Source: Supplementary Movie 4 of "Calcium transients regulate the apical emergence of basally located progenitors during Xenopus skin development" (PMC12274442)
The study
The authors use the developing mucociliary skin of Xenopus laevis embryos to study how progenitors lying beneath the surface layer, such as those of multiciliated cells (MCCs), join the overlying epithelium, and whether intracellular calcium plays a part.

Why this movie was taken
It accompanies the drug experiments. According to the text, embryos were treated with 2APB, which blocks IP3 receptors and other membrane calcium channels, and calcium was imaged live in intercalating MCCs. The treatment is not printed in the frames, and the dose and exact stage are not given for this movie. Left panel: merge of mem-GFP (membrane marker, shown in magenta) and atub:GECORED (shown in green), a calcium indicator expressed from an MCC-specific alpha-tubulin promoter and brighter when calcium rises. Right panel: apparently the same field, atub:GECORED alone. Confocal live imaging at room temperature; 127 frames, printed clock 0 to 3780 s, so about 30 s per frame. No scale bar is visible in the frames supplied.

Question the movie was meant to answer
How does the calcium signal in MCCs behave over time in embryos treated with 2APB?

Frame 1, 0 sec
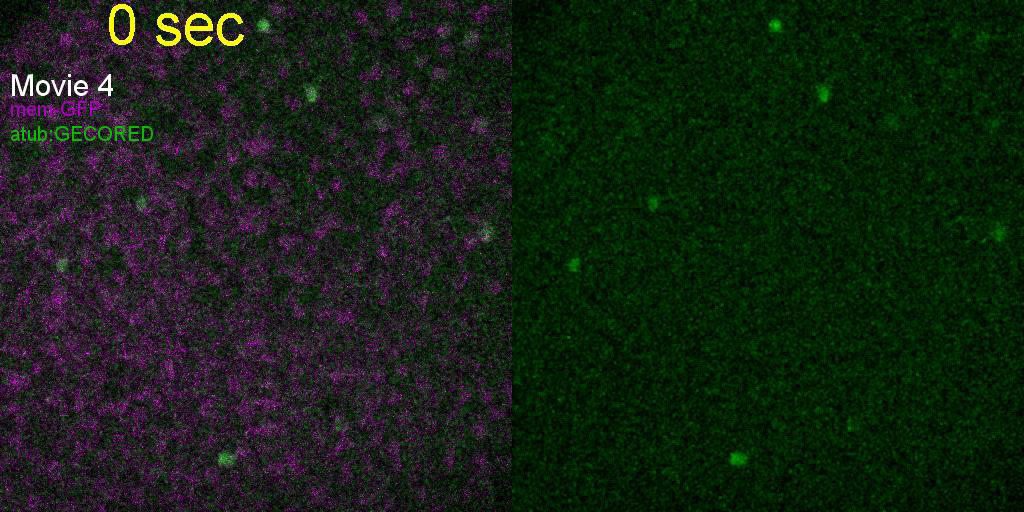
The embryonic skin of Xenopus has two layers at this stage: an outer epithelium, mostly mucus-secreting cells, and an inner layer where multiciliated cell (MCC) progenitors are born. From other work, Notch-mediated lateral inhibition spaces these progenitors out. They then move up radially, wedge in where outer cells meet, expand an apical surface and grow cilia. Calcium could drive parts of this by acting on actomyosin and adhesion. Typically, IP3 opens receptors on the endoplasmic reticulum, stored calcium enters the cytosol, and pumps clear it, producing transients. 2APB should block that release, though it also affects store-operated entry and TRP channels, so a change in calcium would not identify IP3 receptors alone.

At the start, about six scattered cells have enough indicator and calcium to stand out, with a few fainter ones. Their separation fits the spaced MCC pattern, and the alpha-tubulin promoter suggests they are already committed to that fate. Because GECORED is read by intensity alone, one frame cannot tell high calcium from high expression; differences between cells may be either, or depth. The mem-GFP signal is too grainy to trace cell borders, so whether these cells have reached the surface is unclear. The test is whether any cell now brightens and recovers over minutes.

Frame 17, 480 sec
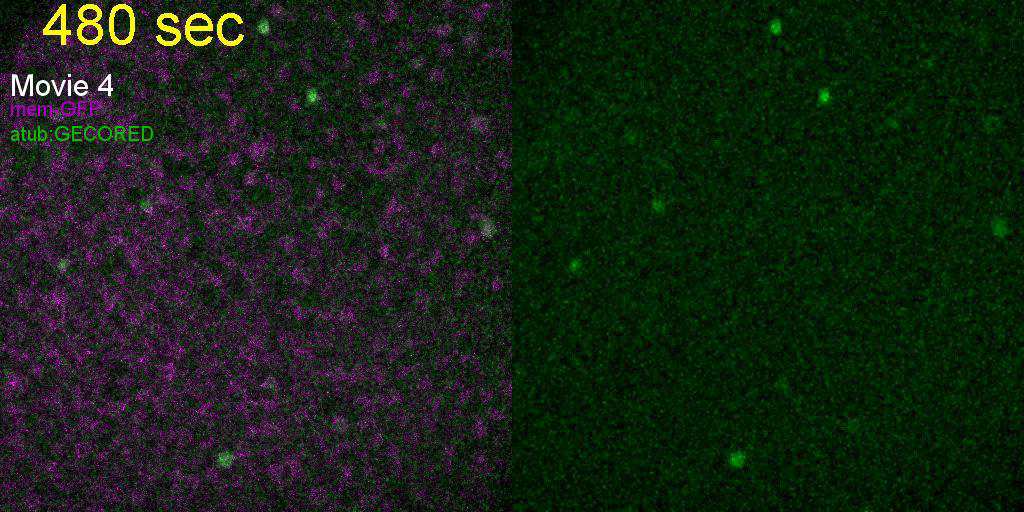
The MCCs hold their calcium roughly steady over these eight minutes: the same six cells stay visible, and none rises more than about a quarter above its usual level in any 30 s frame. The slightly brighter, more compact upper cell at 480 s is within this frame-to-frame flicker. This is what blocked store release would look like, with leak and pumping in balance, but cells resting between transients would look the same. The interval is long enough to be informative but not decisive: in a companion movie of the same study, with the same reporter and frame interval and no drug named in the frames, one MCC nearly doubles its signal for a single frame every few minutes while most of its neighbours stay flat. Only spikes much shorter than 30 s would be missed here.

The very faint cells between the bright ones are present from the start and hold their level, dropping in and out of view only because they sit near the noise. They probably express little indicator or lie deeper.

The cells are not frozen. The upper MCC of the left-hand pair shifts by perhaps a third of its width relative to its nearest labelled neighbour, and the mem-GFP-labelled cells around it shift by the same amount, so the deforming tissue carries it rather than the cell crawling. No insertion into the surface can be resolved.

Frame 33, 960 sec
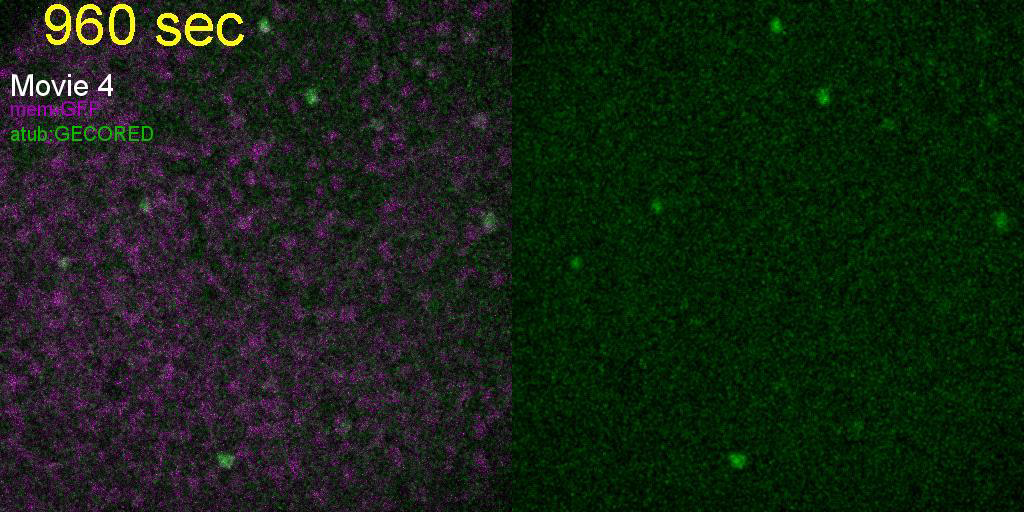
The MCCs still show no calcium transient. All six cells stay lit from 480 to 960 s, and none exceeds its usual level by more than about a quarter in any 30 s frame, so even a single-frame doubling should have been seen. The lower of the two uppermost cells has faded by roughly an eighth since the first eight minutes. That is slow and confined to this cell, so a shift in depth or a small fall in resting calcium fits better than bleaching. Steady calcium remains consistent with 2APB blocking release, but quiet resting cells fit equally well.

The very faint cells between the bright ones neither brighten nor fade on average; one only seems lost around 960 s because it lies at the detection limit. They are not steadily accumulating indicator or gaining calcium.

The MCC at the edge of the field moves steadily toward the upper cells, by about a third of its width in these eight minutes. The mem-GFP-labelled cells around it move the same way over most of that distance, so the epithelium is probably deforming and carrying the MCC with it, without a matching calcium rise. Its narrower look around 720 s lasts about one frame and is probably noise.

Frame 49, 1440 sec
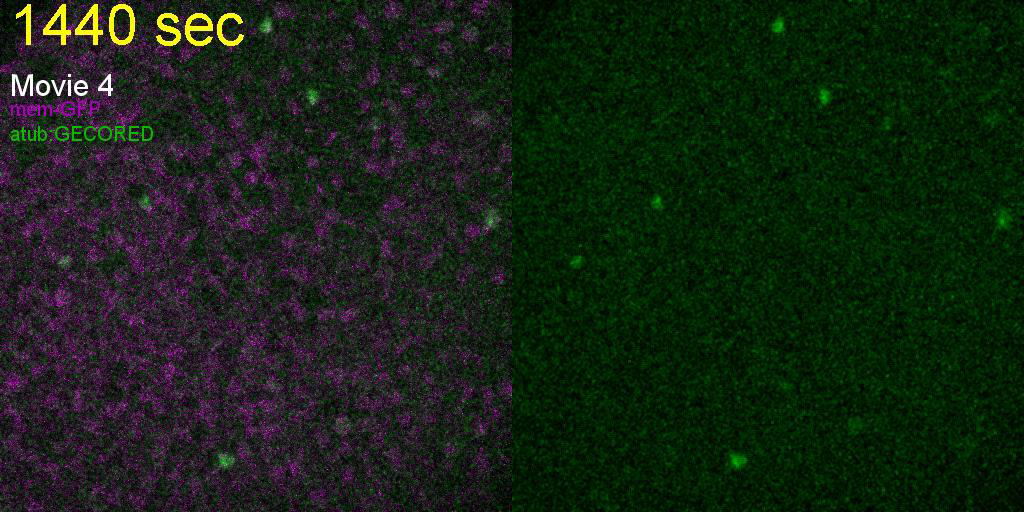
The MCCs pass another eight minutes without a calcium transient. All six cells remain lit, and their small ups and downs are no larger than the flicker between neighbouring frames. After 24 minutes, calcium rises lasting several minutes seem absent or rare in these cells, as expected if 2APB limits release or entry. Quiet resting cells, or an indicator too dim to report small rises, remain possible.

The faint cells stay at the same places, including the one nearest the lowest bright MCC. They are therefore probably real MCCs that express little indicator or lie deeper, rather than noise, and they show no sustained rise.

The MCC at the edge of the field keeps drifting toward the upper cells, again with the mem-GFP-labelled cells beside it. It is elongated along that path throughout, and the apparent change from long at 1290 to 1350 s to more compact by 1440 s is no larger than the noise in its outline. The spacing between the other MCCs barely changes, and no insertion into the surface can be resolved.

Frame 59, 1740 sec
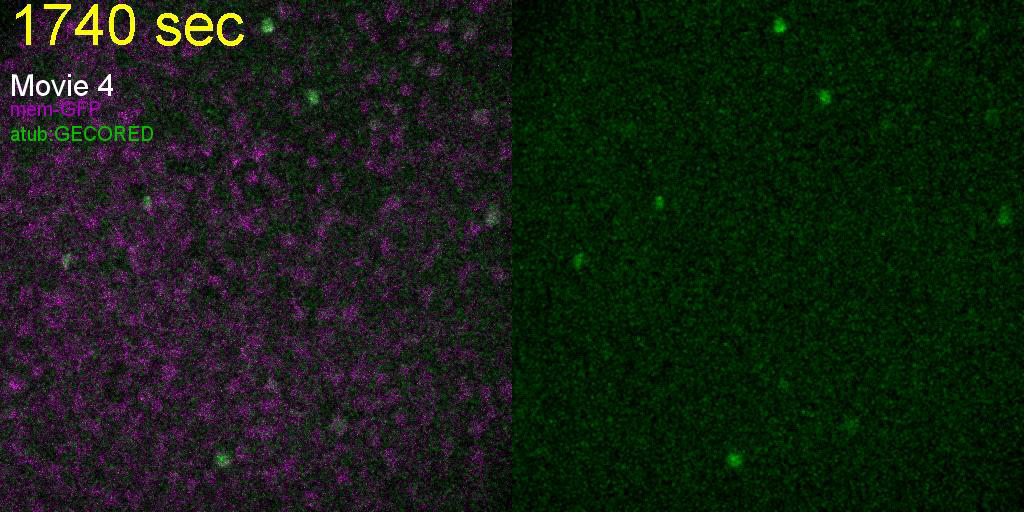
The MCCs still hold calcium near baseline for another five minutes: all six stay lit and none makes a large rise and recovery, extending the quiet period to 29 minutes. This remains compatible with 2APB blocking release or entry, but equally with resting cells. The haze over the whole indicator field drops by about a tenth around 1600 s while mem-GFP and the MCCs' own signal above it do not, so this is an imaging step and not a tissue-wide fall in calcium.

The MCC at the edge of the field is slightly brighter than usual around 1530 to 1650 s, by roughly a sixth, and is back near its usual level by 1740 s. Its dimming is therefore a return from a small elevation, with no measurable change in elongation. A shift in depth or a slight, slow calcium rise could do this; an intensity-only reporter cannot separate them.

The lowest bright MCC drifts slightly toward the two MCCs on the left, which shift slightly the opposite way, all by less than a cell width. The mem-GFP-labelled cells around each of them, and the faint MCC near the lowest one, move with them, so the tissue is deforming and carrying them; none needs to crawl. No surface insertion is resolvable.

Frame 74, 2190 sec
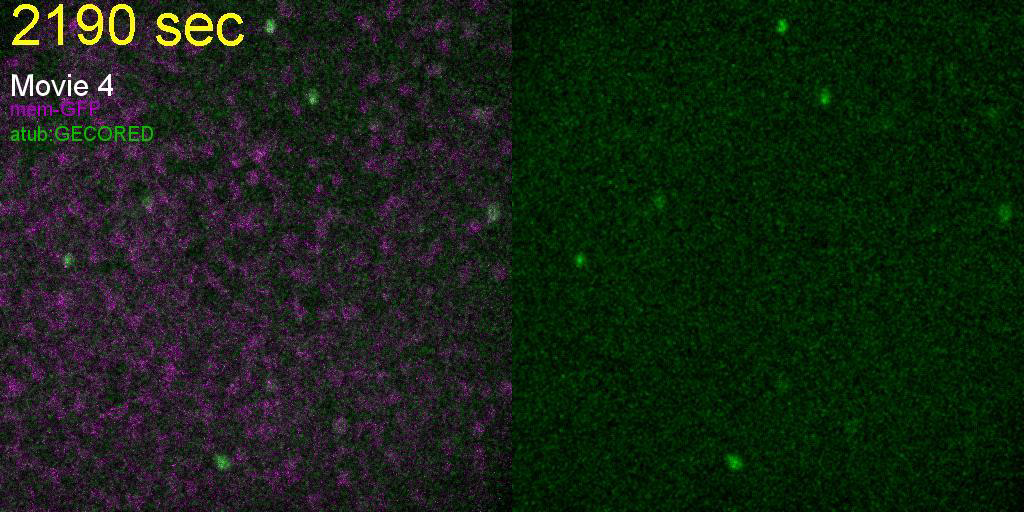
The MCCs still show no transient, and the paired cells at the left differ only slightly. The upper of the pair keeps its usual signal until about 2100 s, then falls by roughly a seventh and looks broad and faint by 2190 s. Its lower neighbour stays within a few per cent of its own average, though it looks compact and a little brighter in some frames around 2190 s. Bleaching or a field-wide drug effect should dim both, so the small fall, if real, is local to one cell.

The faintness is exaggerated because the haze over the whole indicator field rises from about 2130 s, lowering the contrast of this dim cell; mem-GFP does not change, so the haze is not a tissue-wide calcium rise. The MCC at the edge of the field is also slightly dimmer by the end of the interval. Against the haze, the upper left-hand cell's outline is barely larger than before. A shift through the focal plane or a slight calcium dip could explain what remains, and the change is close to the noise.

The lack of large transients now extends past 36 minutes, still compatible with 2APB action or with resting cells.

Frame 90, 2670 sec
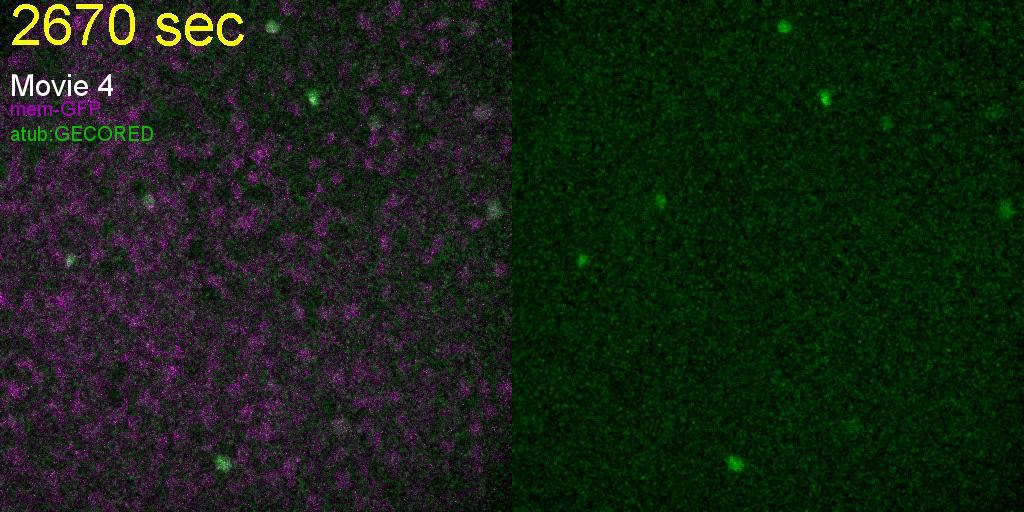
No MCC shows a calcium spike, and the upper left-hand cell returns to its usual signal. It stays about a seventh low and looks broad and faint until around 2400 s, then is brighter and clearer from about 2430 s. The haze over the whole indicator field clears at that same moment, so much of the apparent recovery is restored contrast. Its lower neighbour stays near its average throughout.

The faint cell's recovery shows that it had not lost its indicator or bleached. With the haze discounted, the dip lasted four or five minutes and was shallow, so a small shift in depth is likelier than a calcium event; a slight dip and recovery in calcium remains possible. The MCC at the edge of the field is similarly a little low over these minutes and partly recovers.

The two uppermost MCCs differ slightly at 2670 s, one dimmer and the other brighter, each by about a tenth in that frame, which is ordinary flicker. The absence of large, minutes-long transients now extends past 44 minutes. The tissue still moves, and the MCCs with it, so 2APB, if present, has not stilled the epithelium, but no surface insertion is resolvable.

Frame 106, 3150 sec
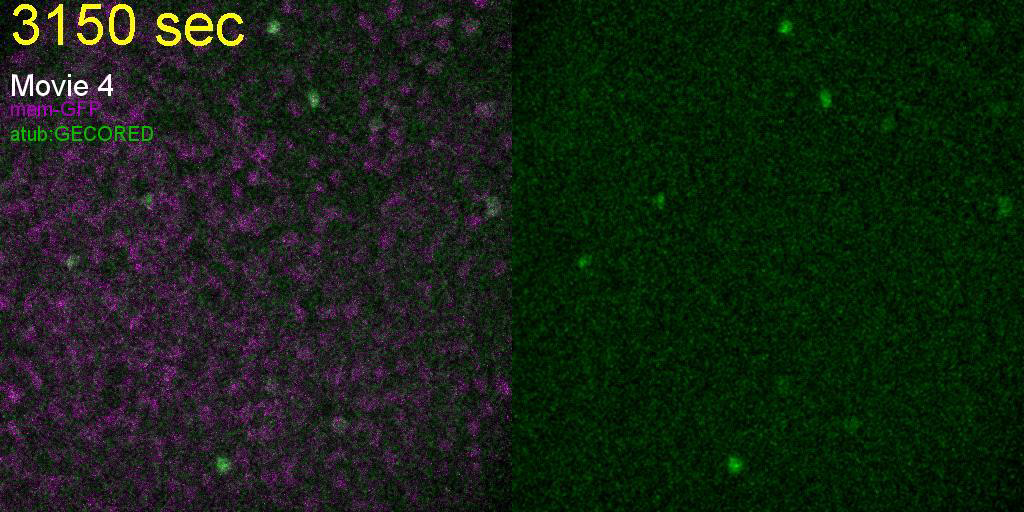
The MCCs still hold calcium near baseline: all six stay lit and none makes a sustained rise and recovery, extending the quiet period past 52 minutes. The second uppermost cell, a tenth brighter at 2670 s, is back to its usual level by 2700 s and stays there, so that was flicker.

The upper cell of the left-hand pair is gradually changing shape, becoming more angular, while the lower one lies more obliquely from about 2820 s. Their frame-to-frame patchiness is noise, but the slower change persists when neighbouring frames are taken together. Neither cell's signal changes by more than about a tenth on average, so the MCCs can deform modestly without a large, lasting calcium change. Active cortical remodelling or passive pulling by neighbours could do this.

The very faint cell above the lowest bright MCC is still present at its earlier level; it comes and goes in single frames because its signal is close to the noise. It is not newly emerging or steadily gaining calcium. Surface insertion remains unresolved.

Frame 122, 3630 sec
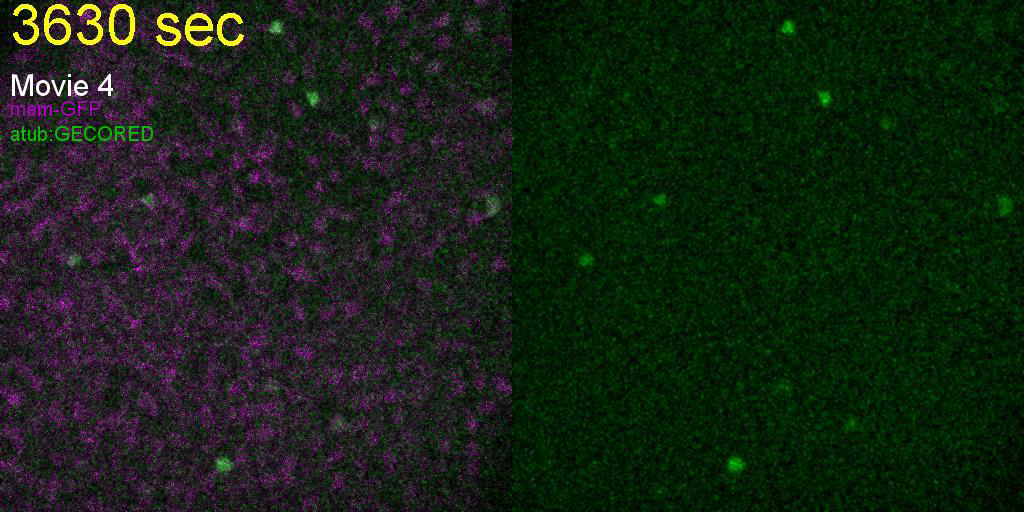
The MCCs keep their calcium near baseline: all six remain lit without a sustained rise and recovery, extending the quiet period past an hour. They have also kept their cytosolic indicator and show no lasting calcium overload, so gross membrane rupture is an unlikely reason for the quiet. Blocked release or entry under 2APB and simple rest both still fit. No 30 s frame brings any of the six more than about a quarter above its usual level, so only spikes much shorter than that could be missed.

The upper cell of the left-hand pair keeps its angular outline, roughly triangular by 3330 s and still so at 3630 s. Its dips around 3180, 3300 and 3480 s each last one frame and recover at once, as noise would; averaged over minutes its signal is as high as at any time so far. Its neighbour is oblique, without brightening beyond flicker. The change of shape therefore comes without a calcium rise that this reporter can detect.

The very faint cell above the lowest bright MCC stays at its usual level even when it cannot be picked out in single frames, which argues against steady indicator accumulation or a slow calcium rise. Surface insertion remains unresolved.

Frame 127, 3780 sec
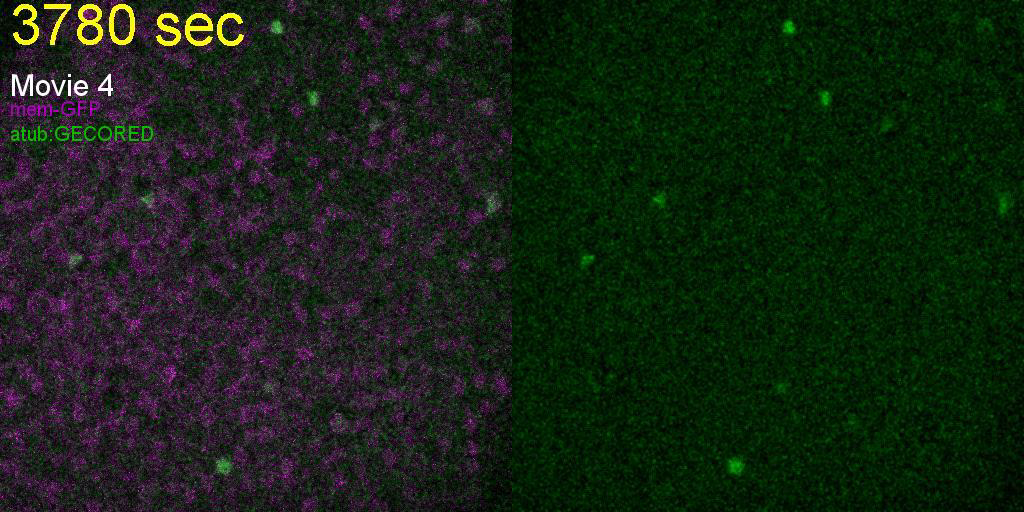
The MCCs end the movie as they began, with calcium near baseline. All six stay lit from 3630 to 3780 s and none spikes. Over 63 minutes no cell of the six exceeds its usual level by more than about a third in any 30 s frame or a fifth over 90 s, and their slower drifts stay within about a fifth. A doubling that lasted a single frame would have stood out.

The left-hand pair changes little. The lower cell is slightly dimmer at 3690 and 3720 s and back by 3750 s, which is close to flicker, while the upper one keeps its angular outline.

Quiet calcium is what 2APB should produce by limiting store release or entry. In two companion movies of the same study with no drug named in the frames, some MCCs do fire at the same frame interval: one roughly doubles for a single frame five times in 24 minutes, and others rise for minutes. Most cells in the one carrying the same MCC-specific reporter stay flat over that time, so six quiet cells for an hour favour suppression without excluding simple rest; stage, depth and magnification may also differ. Independent work found stochastic calcium bursts in Xenopus MCCs, and linked the effect of 2APB on their apical actin to IP3-driven release rather than store-operated entry [PMC11942550]. Because surface insertion never became resolvable, the movie does not show whether quiet calcium impairs intercalation.

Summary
Xenopus MCC progenitors are born beneath the outer epithelium, then move up between its cells. Calcium released through IP3 receptors or entering from outside could regulate the actomyosin and adhesion this needs; 2APB should limit both routes, though not selectively. Here the indicator marks six well-separated MCCs and several fainter cells, all present from the start. From 0 to 3780 s all six stay lit near baseline: none exceeds its usual level by more than about a third in any 30 s frame, and slower drifts stay within about a fifth. The upper left-hand cell looks broad and faint around 2190 s, but its own signal falls by only about a seventh from 2130 to 2400 s, while a haze over the whole indicator field lowers its contrast. The MCCs also move. The one at the right edge travels about two cell widths toward the upper cells at a fairly steady pace, and the mem-GFP-labelled cells around it go with it. mem-GFP is too grainy to show whether any cell inserts into the surface.

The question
In these cells, described as 2APB-treated, MCC calcium is quiet: it stays near a low, noisy baseline, with neither minutes-long transients nor single-frame doublings. In companion movies of the same study with no drug named in the frames, some MCCs do fire. With the same MCC-specific reporter and frame interval, one cell roughly doubles for a single frame five times in 24 minutes, though most of its neighbours stay flat. In another, some MCCs rise for minutes. The comparison supports suppression by 2APB, in line with the IP3-dependent calcium signalling proposed for Xenopus MCCs [PMC11942550]. It does not prove it: this movie has no pre-drug period, only six well-lit cells, and possibly a different stage, depth and magnification. Spikes much shorter than 30 s or smaller than the noise could be missed, and a single-intensity indicator cannot give absolute calcium.

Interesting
First, the right-edge MCC moves about two cell widths, more than the other bright MCCs, without a large calcium rise. Surrounding mem-GFP-labelled cells cover about four fifths of that distance in the same direction, and the flow is faster nearer the edge. The other bright MCCs likewise follow their neighbours to within about a third of a cell width. Tissue flow therefore explains most or all of the motion, and I am fairly confident of this; a small active share is possible. Tracking all nuclei would settle it.

Second, the upper left-hand MCC gradually becomes angular over the second half of the movie without a lasting calcium change, which fits a cell wedged or pulled among neighbours. I am fairly sure of the shape change, not its cause. Z-stacks with a sharper membrane marker would show whether it is inserting.

Third, a faint cell above the lowest MCC holds a steady, dim signal throughout and only seems to come and go in single frames. It may be a deeper or later-differentiating MCC; confidence is low. Deeper stacks, then MCC-marker staining, would test this.

